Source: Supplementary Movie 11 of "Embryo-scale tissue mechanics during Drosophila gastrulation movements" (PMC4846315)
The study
The authors film whole living Drosophila embryos during early gastrulation with multiview light-sheet microscopy, and use mutants, infrared laser manipulation and a computer model to ask how the different cell groups around the embryo interact mechanically.

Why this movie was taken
It belongs to the experiments in which a group of cells is immobilized on one side. An infrared femtosecond laser cauterizes a patch of tissue and can attach it to the overlying vitelline membrane, an immobile shell around the embryo. One cross-section view is shown, in inverted grey (signal dark). The signal is most likely the membrane marker Gap43::mCherry, which shows cell outlines; the caption does not name it. The black spot labelled "fixation" is the treated site, bright because of the laser exposure. Ventral appears to be at the bottom, but this is not labelled. A green mark shows 0°; angles are in degrees. The printed clock runs from 3.8 to 15.8 min, counted from a developmental reference point. The scale bar has no printed value (probably 100 µm).

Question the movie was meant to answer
How does the tissue around the embryo behave over time when one site on one side is held in place?

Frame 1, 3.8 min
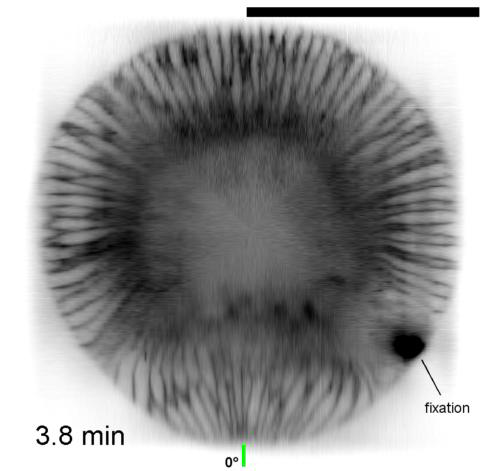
The embryo is a single layer of tall epithelial cells wrapped around a central yolk, seen here in cross-section. Membrane label, probably Gap43::mCherry, outlines the cells as radial lines, with apical ends facing the vitelline membrane and basal ends facing the yolk. In normal gastrulation, ventral mesoderm cells, specified by Twist and Snail, assemble contractile actomyosin at their apical surfaces, constrict and fold inward. Lateral ectoderm on both flanks shifts ventrally to fill the space, while dorsal cells flatten and stretch.

Because the cells are joined by adherens junctions, pulling in one region should be felt by its neighbours. The experiment tests this by pinning one flank: the cauterized patch lies roughly 55° from the ventral midline, probably in ectoderm just outside the mesoderm, and cell outlines are lost around it. If the anchor holds, that flank should yield less tissue than the free one, possibly skewing the furrow.

For now the epithelium is still closed and tall all round, with no furrow. The ventral cells' membranes converge toward the surface near 0° and splay toward the yolk, which suggests that apical constriction has begun, although a single frame cannot show movement. Dorsal cells remain columnar, so they have not visibly stretched yet.

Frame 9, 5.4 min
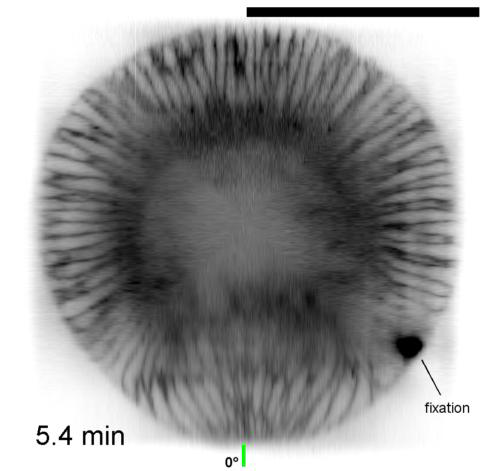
The ventral cells are still in the shape-change phase before folding. Over these 1.6 min their lateral membranes lean more steeply: they stay bunched at the surface near 0° and fan out more widely toward the yolk, and the cells on either side tilt their apical ends toward the midline. That progressive change strengthens the earlier reading of apical constriction. In other studies of this tissue, pulsed apical actomyosin contraction narrows the cell tops while cytoplasm moves basally, and junctions pass tension to the neighbours, which would probably explain the tilt.

The surface has not yet indented, so the tension has changed cell shape without driving inward folding. The ventral fan still looks roughly alike on both sides, but the tissue around it is already starting to move unequally. Lateral ectoderm on the free flank creeps about 2 µm ventrally (if the bar is 100 µm) and dorsal cells shift a similar distance toward that flank, while cells just dorsal to the fixed patch move less than about 0.5 µm. The patch keeps its position, as expected if it is anchored to the vitelline membrane. The dorsal cells remain tall, with no clear stretching.

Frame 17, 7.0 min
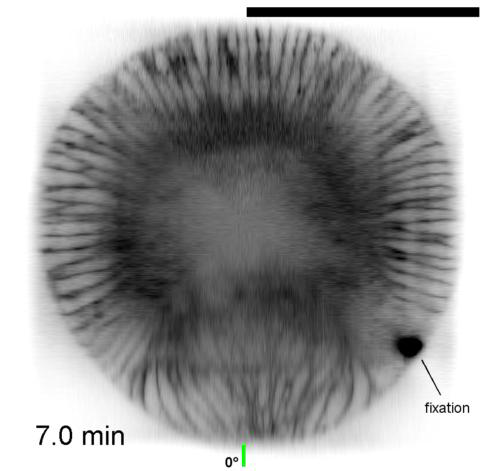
The constricting mesoderm is now pulling unequally on its two flanks. Over 1.6 min the point where ventral membranes bunch at the surface drifts from 0° toward the fixed side, by roughly 8 µm if the bar is 100 µm. On the free flank, ectoderm cells slide ventrally as intact columns, and dorsal cells near the midline shift slightly toward that flank. The patch stays put, and the strongly curved cells between it and the mesoderm barely move.

This is what a one-sided anchor predicts: apical tension probably acts both ways, but only the free ectoderm can yield, so the contracting domain shortens toward the anchor. Whole-embryo rotation is less likely, because the patch itself does not move. The movement is gradual, suggesting steady pulling rather than tearing.

The ventral fan also bows more strongly at its edges, consistent with continued apical narrowing and basal expansion. No clear furrow has formed, so asymmetric flow precedes visible folding here.

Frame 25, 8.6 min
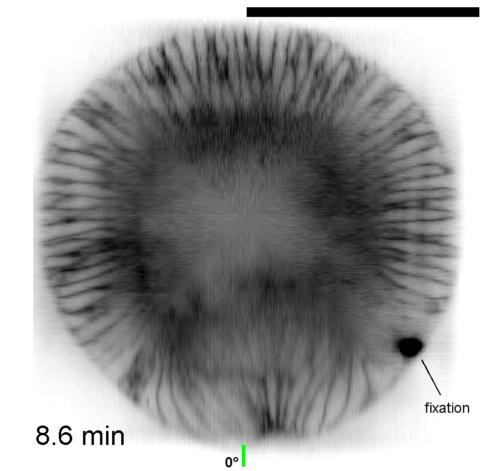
The mesoderm is still being drawn toward the anchor, and its constriction is now concentrated at a focus. At the displaced midline, membranes that were loosely gathered at 7.0 min pack into a tight, dense bundle, consistent with cell apices narrowing further. The bundle lies about 12 µm from 0° toward the fixed side (if the bar is 100 µm), a steady addition of roughly 4 µm.

The free flank supplies the tissue: its bowed outlines at the mesoderm edge advance toward the midline, and lateral columns follow ventrally. Dorsal cells shift several micrometres toward that flank, more so farther from the dorsal midline, which suggests that stretching is beginning. The patch and the bowed cells beside it stay nearly in place.

The fan has become lopsided. Outlines between the bundle and the free flank turn faint and sparse, possibly because those cells are stretched or tilted out of plane. The surface at the bundle looks slightly flattened, perhaps an incipient groove, but no open furrow is visible.

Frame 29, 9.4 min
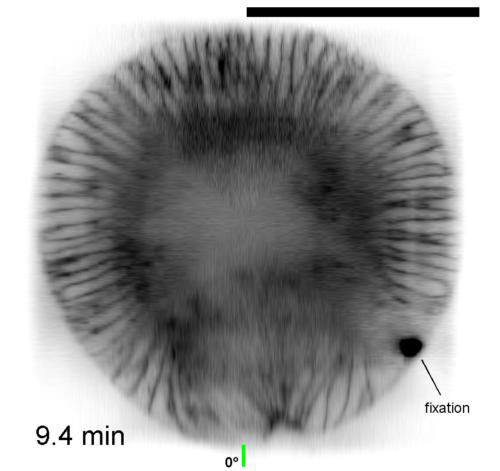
The mesoderm crosses from shape change into folding, and it folds off-centre, toward the anchor. The packed apices stay near the surface until about 9.0 min, then sink several micrometres by 9.4 min (if the bar is 100 µm), leaving a small notch with dense membrane along its fixed-side slope. This supports the earlier suspicion of an incipient groove. Apical tension is probably now high enough, with the cells already tapered, to buckle the sheet inward.

The notch is lopsided. On the free side, mesoderm outlines arc obliquely toward it beneath a broad, pale shoulder, as if those cells are being dragged sideways; on the fixed side, the fan is steeper and changes little. The patch still holds.

Farther away, membrane on the free-side dorsal shoulder slides about 5 µm ventrally while cells at the dorsal midline follow about half as far, 2-3 µm toward the free side. That difference strengthens the case that dorsal tissue is stretching on the free side, probably passively, while also being pulled across the dorsal midline.

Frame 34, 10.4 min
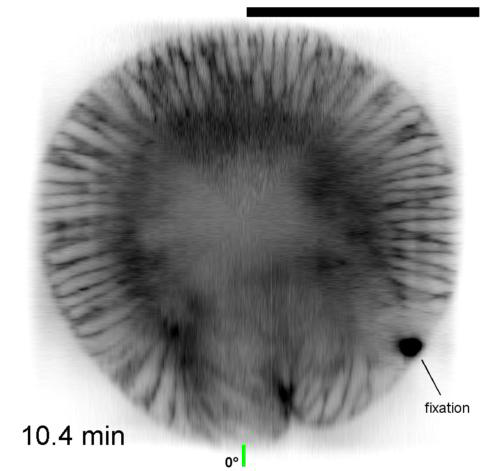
The mesoderm's off-centre notch becomes a true furrow: the packed apices sink roughly 10 µm in 1 min (if the bar is 100 µm), without a clear late acceleration, and a narrow cleft opens behind them. Their drift toward the anchor slows to a few micrometres, so movement is now mainly inward. Apical tension is probably now bending the already tapered sheet; in other work, lateral shortening of mesoderm cells helps at this stage, but these blurred outlines cannot test that.

The two lips form differently. On the fixed side, the previously steep fan curls into a compact, rounded lobe of bowed cells, so the anchor limits sliding without preventing bending. On the free side, a broader lip bulges farther outward, with faint outlines sweeping obliquely toward the cleft.

Free-side lateral cells flow ventrally about 8 µm in this minute, faster than before, so the flow gathers speed as the furrow opens. They outpace cells near the dorsal midline, which shift about 3-4 µm, consistent with continued dorsal stretching. Beyond the patch, the fixed flank is nearly still, suggesting that the anchor shields it from the mesoderm's pull.

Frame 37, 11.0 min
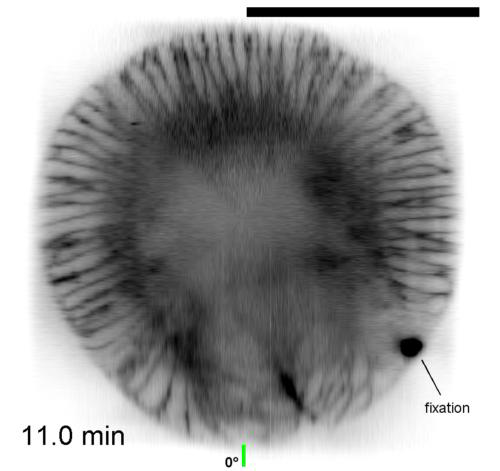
The free-side lip is now rolling over the furrow, turning an upright cleft into an oblique one. The inner end of the packed mesoderm membranes sinks only a few micrometres, but the cleft's mouth shifts roughly 5 µm toward the anchor (if the bar is 100 µm). The earlier mainly inward phase was therefore brief: sideways transport has resumed at the surface, while the buried apices lag behind.

The anchor acts like a wall. Between the cleft and the stationary patch, the once-rounded lobe narrows and its cell outlines become wavy and crowded, probably because those cells are squeezed from the free side and have no room to slide.

Free-side ectoderm keeps feeding the movement. Lateral columns move ventrally about 6 µm in 0.6 min, fairly steadily, and dorsal membranes follow toward that flank by several micrometres. Cells beyond the patch remain nearly still, strengthening the idea that the anchor blocks transmission of the pull. The ectoderm could also be pushing inward actively, which this view cannot separate from mesoderm pulling; in other embryos lateral ectoderm shortens, and moves ventrally, even without mesoderm invagination (PMC8896829).

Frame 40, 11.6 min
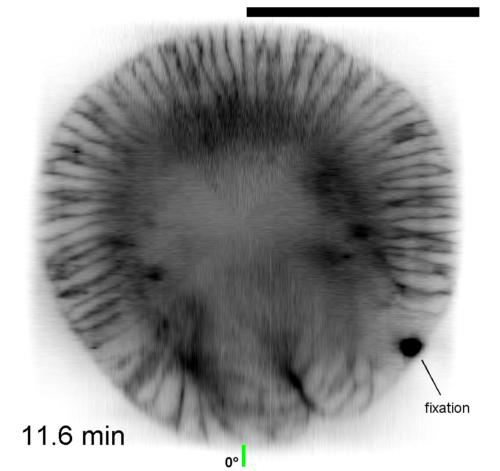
The free flank is still being drawn into the oblique furrow, but its cells now move mostly at their outer ends. Ectoderm columns there slide ventrally about 6-7 µm in 0.6 min (if the bar is 100 µm), at a steady pace. Dense membrane along their basal side shifts only about half as far, and barely at all next to the mesoderm. Near the lip, outlines converge on one basal focus and splay toward the surface, so marginal cells are becoming wedges, opposite in shape to the constricted mesoderm. Apical junctions probably carry most of the pull, with the basal ends dragged behind.

The packed mesoderm apices stretch into a thinner, longer line, its outer end creeping a few micrometres toward the anchor. This looks like the cleft closing as its walls meet, more than much deepening.

The fixed-side lobe looks rounded again, with smoothly bowed outlines, so my earlier reading of progressive squeezing is weaker. The patch and the tissue dorsal to it remain still, so the anchor still holds.

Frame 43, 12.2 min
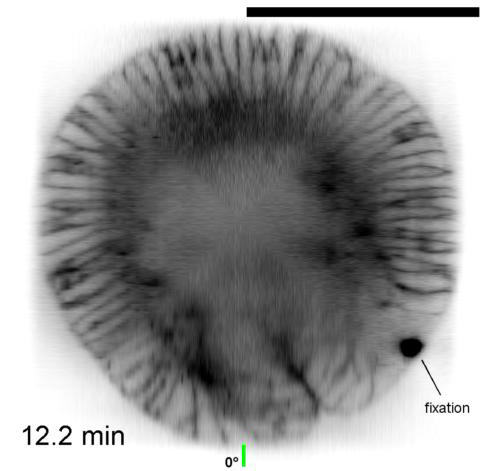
The free-side ectoderm now moves as a whole, its basal side catching up with its surface. Over 0.6 min the two clearest outlines at the lip slide about 7-8 µm toward the midline (if the bar is 100 µm), and the basal focus where they converge moves about as far. The wedges keep roughly the same splay, so the basal lag I described at 11.6 min was probably temporary and the cells are now being carried along more than reshaped. Behind them, narrow, curved columns look closely packed, perhaps because arriving ectoderm piles up at the fold, although clearer focus could contribute.

The furrow advances more slowly. Its mouth shifts about 4 µm toward the anchor, while the thick bundle of mesoderm membrane thins into a long, slanted line, supporting closure of the cleft over further deepening. The free lip bulges over this line as a rounded shoulder. The fixed-side lobe keeps its bowed outlines but loses a few micrometres of width, consistent with mild squeezing against the patch, which still holds.

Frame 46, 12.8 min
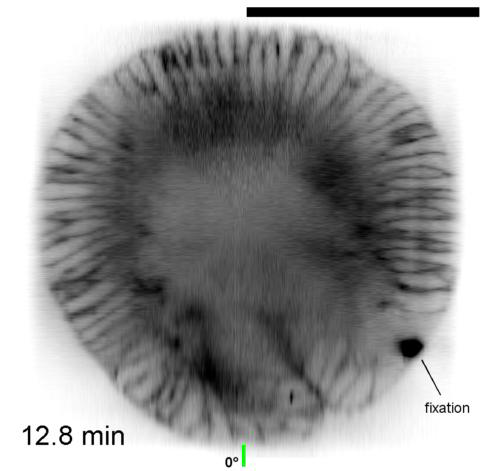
The free flank is slowing a little as ectoderm approaches a furrow that has almost stopped advancing. Outlines at the lip slide about 4-6 µm toward the midline (if the bar is 100 µm), down from 7-8 µm in the previous interval, and the furrow mouth creeps only about 2 µm. Mesoderm pull may be waning, or the crowded lip may resist further movement; this view cannot separate the two.

Behind the lip, free-side ectoderm outlines bow into rounded loops beside a slight surface dent. This strengthens the idea of ectoderm crowding, probably because cells behind still advance about 5 µm, although columns tilting through the section could look similar. In the lip itself, beside the cleft, a pale rounded profile with a dense central spot becomes distinct from 12.6 min, probably curled lip cells cut across rather than along their length.

The buried mesoderm line grows longer and fainter, reaching several micrometres farther inward. Some internalization therefore probably continues after the mouth slows, which qualifies my emphasis on closure over deepening. The patch and the flank dorsal to it remain still, while dorsal cells shift slightly toward the free side.

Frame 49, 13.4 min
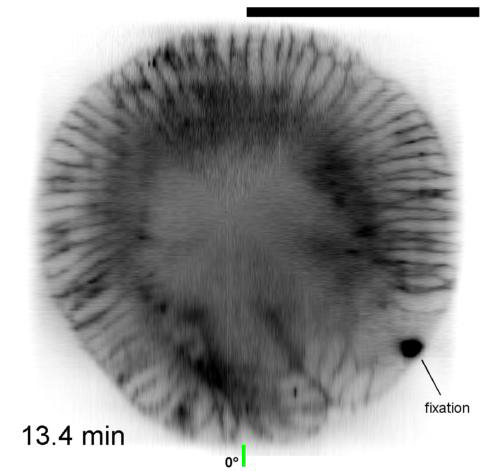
The free-side ectoderm is still being delivered to the fold, while the internalized mesoderm has almost stopped going deeper. Over 0.6 min the looped ectoderm cells behind the lip slide about 4-5 µm toward the midline (if the bar is 100 µm), and small membrane-dense spots along their basal side move a similar distance. Surface and base are therefore still travelling together. The dense membrane at the mesoderm's free-side edge barely shifts, so arriving cells close up on it and outlines near 0° become more crowded. This favours resistance at the fold as a reason for the slowing, although fading mesoderm pull remains possible.

The furrow mouth creeps only 2-3 µm toward the anchor. The buried line fades without clearly reaching farther inward, so continued internalization, which I suggested at 12.8 min, is not supported here.

Between mouth and patch, the fixed-side lobe narrows again and its smooth outlines become faint and irregular, probably through squeezing or tilting out of plane. The patch holds.

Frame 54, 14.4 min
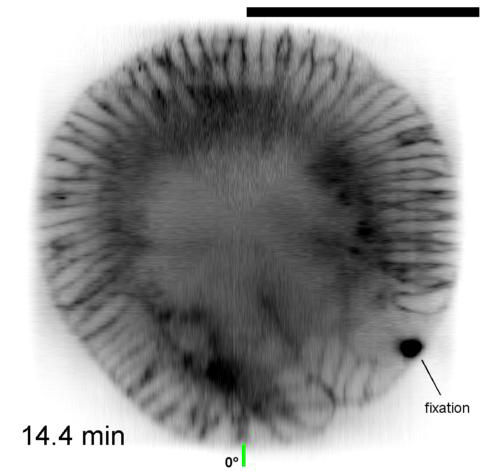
The free flank is decelerating gradually while tissue inside the fold rearranges. Lateral ectoderm still slides about 6 µm ventrally at its surface in 1 min (if the bar is 100 µm), and its basal side about 4 µm, a shorter path on the inside of the curve; the rate is somewhat below that of the previous interval. The furrow mouth gains only about 2 µm toward the patch. The buried mesoderm line fades, but its faint inner end reaches several micrometres farther toward the yolk, so internalized mesoderm is probably still sinking or elongating.

At the mesoderm's free-side edge, the elongated dense membrane gathers over about 0.6 min into a compact clump, carried roughly 5 µm toward the anchor. Beside it, a pale, rounded profile about 15 µm across becomes clear beneath an arch of membrane and persists. Internalized cells are probably losing their wedge shape and rounding, as mesoderm does after invagination in other embryos, although one section cannot show whether this is one cell.

The looped ectoderm outlines behind the lip give way to straighter, narrow columns, so my crowding interpretation is weaker: the loops may have been temporary bending or tilt out of plane. The patch holds.

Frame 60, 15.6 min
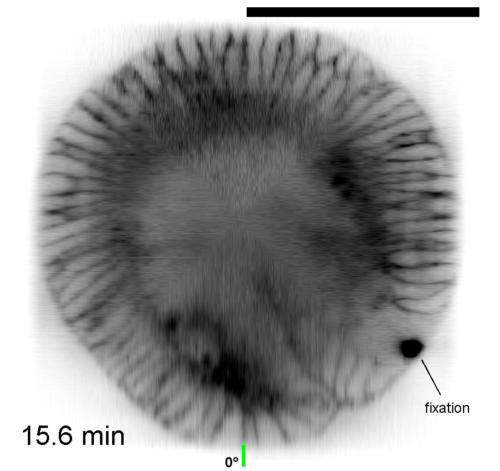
The free-side ectoderm is still creeping ventrally, while cells at the fold rearrange without deepening the furrow. A mid-depth membrane spot, the basal spots and the pale rounded profile all shift about 4-5 µm in 1.2 min (if the bar is 100 µm). The flow has therefore not stopped, and the free flank is being carried nearly as one sheet.

Near 0°, a dense membrane bundle resolves from about 15.2 min into separate outlines that converge on the membrane-dense base and splay toward the surface. Cells in the free-side lip are probably becoming wedge-shaped as the sheet bends over the buried mesoderm, although tilt into the section could contribute.

The rounded profile persists as beaded membrane collects beneath it, consistent with internalized cells rounding and packing, though their identities remain uncertain. The buried mesoderm line stays diffuse and no deeper. The patch and its dorsal neighbours hold almost still, so the furrow remains displaced toward the anchor.

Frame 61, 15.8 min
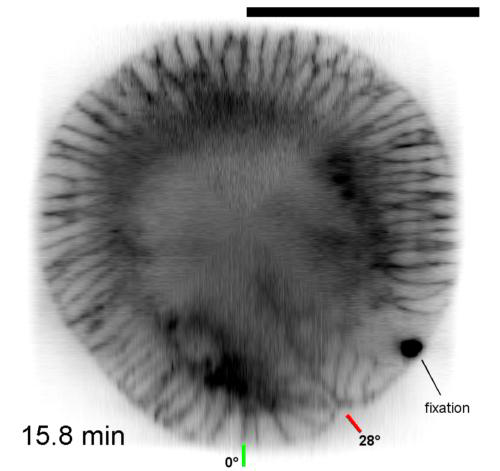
The free-side ectoderm has not stopped: over these last 0.2 min its lateral columns still slide about 0.8 µm ventrally (if the bar is 100 µm), a pace close to that of the preceding minute, while the wedge-shaped lip cells shift about half a micrometre or less. The movie therefore ends during slow delivery of ectoderm, not in a settled state, although so short an interval measures the rate only roughly.

What is new is the authors' mark at the furrow mouth, 28° from 0°, about halfway to the still-stationary patch near 55°. Along the surface that is roughly 40 µm (if the bar is 100 µm), in line with the stepwise drift I followed. The mesoderm therefore still folded with one flank held, but closed where the unequal supply of tissue let it: the free ectoderm travelled past the original midline, while the fixed flank gave little. This suggests that furrow position is set partly by how readily each flank yields, not only by where cells constrict.

The cells left between furrow and patch are probably mostly ectoderm, though no fate marker confirms this. The mesoderm is normally about 18 cells wide (PMC9081377), so its outermost cells on this side may also remain at the surface.

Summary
The epithelium acts as a connected sheet: ventral mesoderm constricts apically, probably through actomyosin, and neighbouring tissue yields. From 3.8 to 5.4 min, ventral cells became wedge-shaped while the free flank only crept. By 7.0 min their constricting apices were drifting toward the fixed flank while free-side ectoderm slid ventrally. Membranes packed into an off-centre bundle at 8.6 min, sank by 9.4 min and formed a furrow by 10.4 min. The free-side lip then rolled over it, leaving the cleft oblique by 11.0–11.6 min. Free-side flow rose from about 2 to a peak near 10 µm/min (if the bar is 100 µm) around 10.4–11.2 min, then declined gradually to about 5 µm/min, and had not stopped at 15.8 min. The buried mesoderm line faded, its faint inner end still reaching inward until about 14.4 min. Membrane gathered into a compact clump at the free-side mesoderm edge by 14.4 min, beside a rounded profile. By 15.8 min the furrow mouth lay at 28°, about halfway to the patch. Dorsal cells ended visibly wider and somewhat shorter: dorsal tissue lengthened about 1.5-fold around the circumference, while free-side lateral ectoderm hardly stretched and was carried nearly as a block.

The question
With one site held, the free flank supplied most of the tissue. Its ectoderm crossed the original midline and its lateral cells travelled about 50° around the embryo, whereas the patch stayed near 55° and cells just dorsal to it barely moved. Tissue at the dorsal midline was drawn about 27° toward the free side. In the paper's separate wild-type cross-section, lateral cells on both flanks travel only about 20–30° over the same clock, the dorsal midline stays put and the furrow forms at the midline, so one flank here moved about twice as far as usual. The mesoderm still folded, but its furrow moved toward the anchor: about 12 µm from 0° at 8.6 min, roughly 20° at 11.6 min, 26° at 13.4 min and 28° at 15.8 min. Other work reports that anchoring the lateral ectoderm so that it cannot move blocks furrow invagination (PMC9081377), so the free flank's supply probably allowed folding here. The movie answers clearly how this section behaved, but only partly why. It shows one embryo, measures no force, and cannot separate anchoring from laser damage or mesoderm pull from ectoderm push.

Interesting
1. Apices drifted sideways by 7.0 min, before visible folding. Contraction may relocate the fold before buckling begins. The order is fairly certain, its cause less so. Tracking cells in embryos fixed at different distances or times, with myosin labelled, would test it.

2. The cells between furrow and patch curled into a lobe (10.4–11.6 min) although they could hardly slide. Bending may therefore need little tissue supply from that flank. I am moderately sure, because later outlines blur and tilt is possible. Three-dimensional segmentation and fixation closer to the mesoderm would test it.

3. The internal tissue became asymmetric: a membrane-dense clump with wedge-shaped ectoderm converging on it, and a rounded profile, lay on the free side (14.4–15.8 min). In the wild-type cross-section such a dense focus and wedge cells flank the mesoderm on both sides, so what is unusual here is their absence on the held side. Those shapes may need ectoderm to move inward. I am unsure, since one section cannot identify these cells and contrast differs between sides. Twist or Snail labelling, volumetric tracking and later imaging would show their identity and whether the asymmetry persists.

